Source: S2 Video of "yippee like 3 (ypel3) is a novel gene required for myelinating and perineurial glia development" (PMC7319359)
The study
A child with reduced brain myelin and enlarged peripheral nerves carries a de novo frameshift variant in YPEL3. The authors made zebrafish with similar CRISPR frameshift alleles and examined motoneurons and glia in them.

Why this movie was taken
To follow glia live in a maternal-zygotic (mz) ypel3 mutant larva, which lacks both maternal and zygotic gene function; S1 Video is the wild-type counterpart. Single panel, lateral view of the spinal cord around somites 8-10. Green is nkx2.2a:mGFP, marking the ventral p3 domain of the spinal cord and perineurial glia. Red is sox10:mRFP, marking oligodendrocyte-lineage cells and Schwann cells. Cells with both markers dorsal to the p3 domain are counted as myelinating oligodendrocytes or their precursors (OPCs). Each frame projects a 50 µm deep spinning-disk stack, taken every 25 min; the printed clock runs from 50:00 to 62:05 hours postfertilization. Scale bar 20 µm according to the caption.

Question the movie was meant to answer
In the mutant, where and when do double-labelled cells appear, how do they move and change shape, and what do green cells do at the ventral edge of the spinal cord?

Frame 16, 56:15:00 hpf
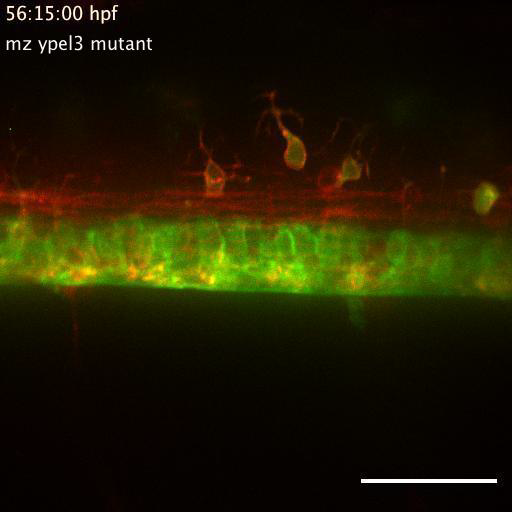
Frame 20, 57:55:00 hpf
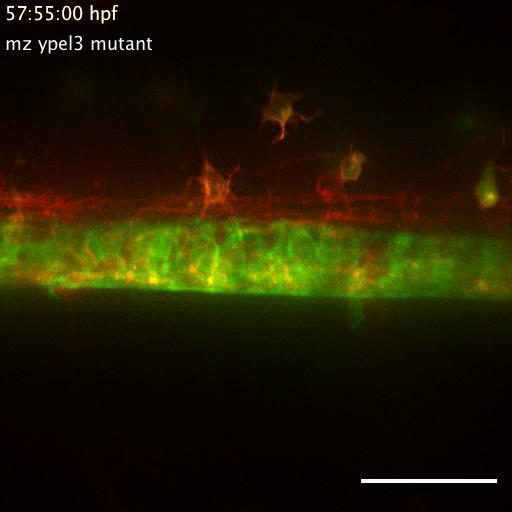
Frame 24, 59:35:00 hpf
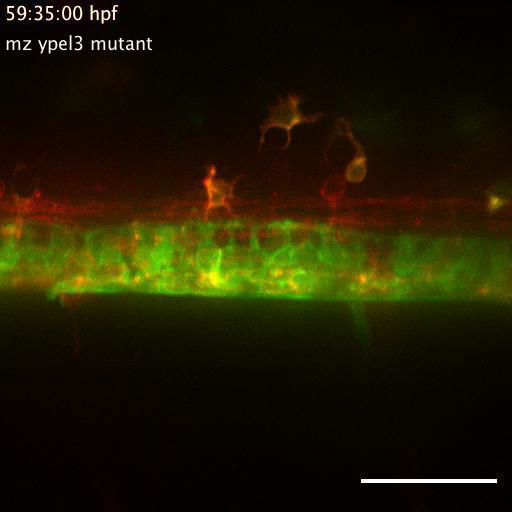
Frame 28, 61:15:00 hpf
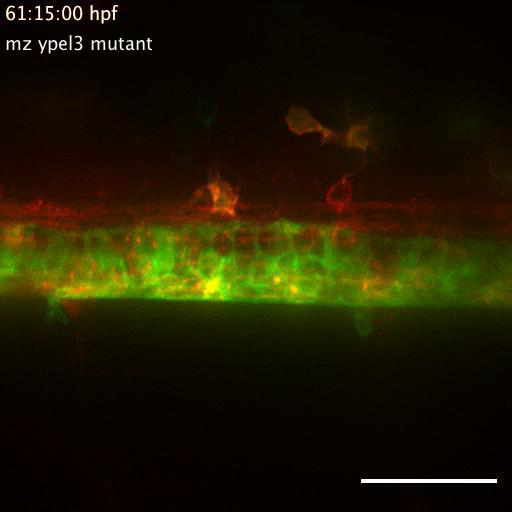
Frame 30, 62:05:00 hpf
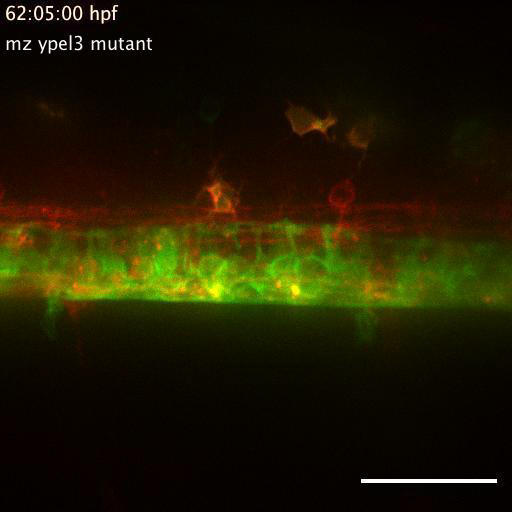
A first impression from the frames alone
A row of round mGFP-free profiles opens inside the dorsal p3 domain late in the movie. Frames: around 57:30 a dark, round, mGFP-free profile appears just above the prominent double-labelled cell. By 58:45 there are at least two. By 59:35-62:05 a row of them is separated by thin vertical mGFP pillars, with a weak mRFP longitudinal fibre crossing at the same level and an mRFP spot at one of them near 59:10. The earlier tissue there was fairly continuous, packed mGFP-positive cells. The notes do not explain this. Inference: cells lacking nkx2.2a expression (for example maturing neurons) may intercalate so that p3 cells are squeezed into radial pillars; p3 cells may lose mGFP at the membrane; or cells may swell or vacuolate. The main alternative is slow depth drift bringing a more lateral layer of neurons and axons into the stack, which the simultaneous mRFP fibre makes plausible.

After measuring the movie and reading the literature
GFP-free gaps open among ventral cord cells
In one mutant and one normal zebrafish movie, round unlabelled spots the size of cell bodies open along the top of a green-labelled strip of the spinal cord during the third day of development; they may be nerve cells lacking the green label, but what they are was not tested.

The p3 domain is the ventral strip of spinal cord marked by nkx2.2a:mGFP. In the mutant movie its dorsal half starts as packed green cells; from 57:30, and mainly from 58:45, round GFP-poor profiles appear there, separated by thin green pillars. The test that would separate biology from optics, looking at the original stacks, cannot be run.

The observation holds. Of five tracked sites, four fall from ratios above 1 early in the movie to 0.52-0.58; the fifth reaches only 0.75. These sites were chosen because they were dark, so the broader check matters more: local contrast drops in the dorsal half of the band while the ventral half, measured identically, does not, with 1-4 dark discs in frames 22-30 and none in frames 1-10. A blind grid was too coarse to find the mutant profiles.

The decisive control is wild type. The same profiles open there, at seven of seven selected sites, over frames 4-17, with up to nine discs at once. Fixed larvae labelled 52 hpf also show a row of GFP-poor gaps beneath a green cap in both genotypes (Fig 4A, 4C); at 56 hpf the row is clear in wild type but less distinct in the mutant (Fig 6). The feature is therefore not specific to the mutation.

What they are is untested. The likeliest reading is neurons without the label settling among labelled cells, by analogy with KA'' neurons of the same domain, which have low nkx2.2a and lie among progenitors at one day (PMC3369957). I put that at 50%. Red signal is not consistently raised inside them, though single red spots are visible. Death is unlikely, as the authors found no TUNEL-positive cord cells.

Drift deserves more weight than I first gave it. Three of the four clear mutant sites darken in the same frame, the right side of the band dims, and a red fibre appears at that level. I give it 25% as the main cause of the mutant onset. Against it are the stable ventral control, sideways shifts of only 0-2 px, the staggered wild-type onsets and the fixed images. Four wild-type sites later brighten again, by refilling or tracker loss.

The paper pictures the gaps, but no passage I read mentions them. A delay in the mutant is the only reading with novelty; with one larva per genotype, and gaps already in a fixed 52 hpf mutant, I give it 7%. This is an ordinary finding. Stacks, a nuclear label and a HuC reporter in several larvae per genotype would settle it.

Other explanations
1) Depth drift or tilt, 25% as main cause of the mutant onset. For: 3 of 4 sites open in the same frame; the red fibre appears at the same level; sharpness falls 0.103 to 0.071 by fr 20 then rises to 0.077; ventral green falls 140 to 92 on the right against 188 to 154 in the centre. In wild type sharpness also dips (0.123 to 0.093) and recovers to 0.110 as gaps become clear. Against: lateral shift 0-2 px per frame in fr 19-30; stable mutant ventral control; wild-type onsets spread over 13 frames; the same pattern in fixed tissue. The deciding test, z-stacks, cannot be run. The passages read do not say whether the projection is a maximum.
2) Green cells with unlabelled interiors becoming visible as they enlarge, 15-20%: membrane reporter, not excluded.
3) Swelling, vacuoles or death, 5%: authors report zero TUNEL+ cord cells, n = 45 per stage and genotype at 32, 56, 72 hpf; live phototoxicity not tested.
4) Bleaching, <3%: cannot make discs beside unchanged pillars.
5) Space left by departing OPCs, <5%: mutant OPCs leave by about 55:25, hours earlier.
6) ypel3-specific defect, <3%: seen in wild type.

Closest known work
Nearest, opened in passages: PMC3369957. Same: nkx2.2a-low KA'' neurons mixed with nkx2.2a+ progenitors in the lateral floor plate, including the nkx2.2a-mEGFP line. Differs: about 1 dpf, and KA'' cells arise there by divisions within the domain; no opening of a row at 50-62 hpf. What is left as new is only the live timing of the gaps in two movies.
PMC7886336, opened in passages: nkx2.2a reporters from 48 hpf to 4 dpf, p3 generates interneurons and includes GFAP+ radial glia; gaps not described in the passages read.
PMC3567028, opened in passages: central canal formation and cell crowding at 24-72 hpf, roof-plate palisade; dorsal, floor plate stretches much less.
PMC3562320, opened in passages: mEGFP line in toxicology, axons.
PMC8970435, PMC7581942: search results only, not opened.

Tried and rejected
Enclosed-minimum detector: 4-8 weak hits in early mutant frames, rejected. Phase correlation: unreliable in x, replaced by template matching, correlation 0.96-0.99. Blind grid: misses visible mutant profiles, so its 0 of 19 is not evidence of absence. Two claims withdrawn after a check: that the mutant profiles open one by one, and that an abrupt fall favours displacement. Back-tracking to fr 1-5 is unreliable because the field moves by up to 27 px between frames.

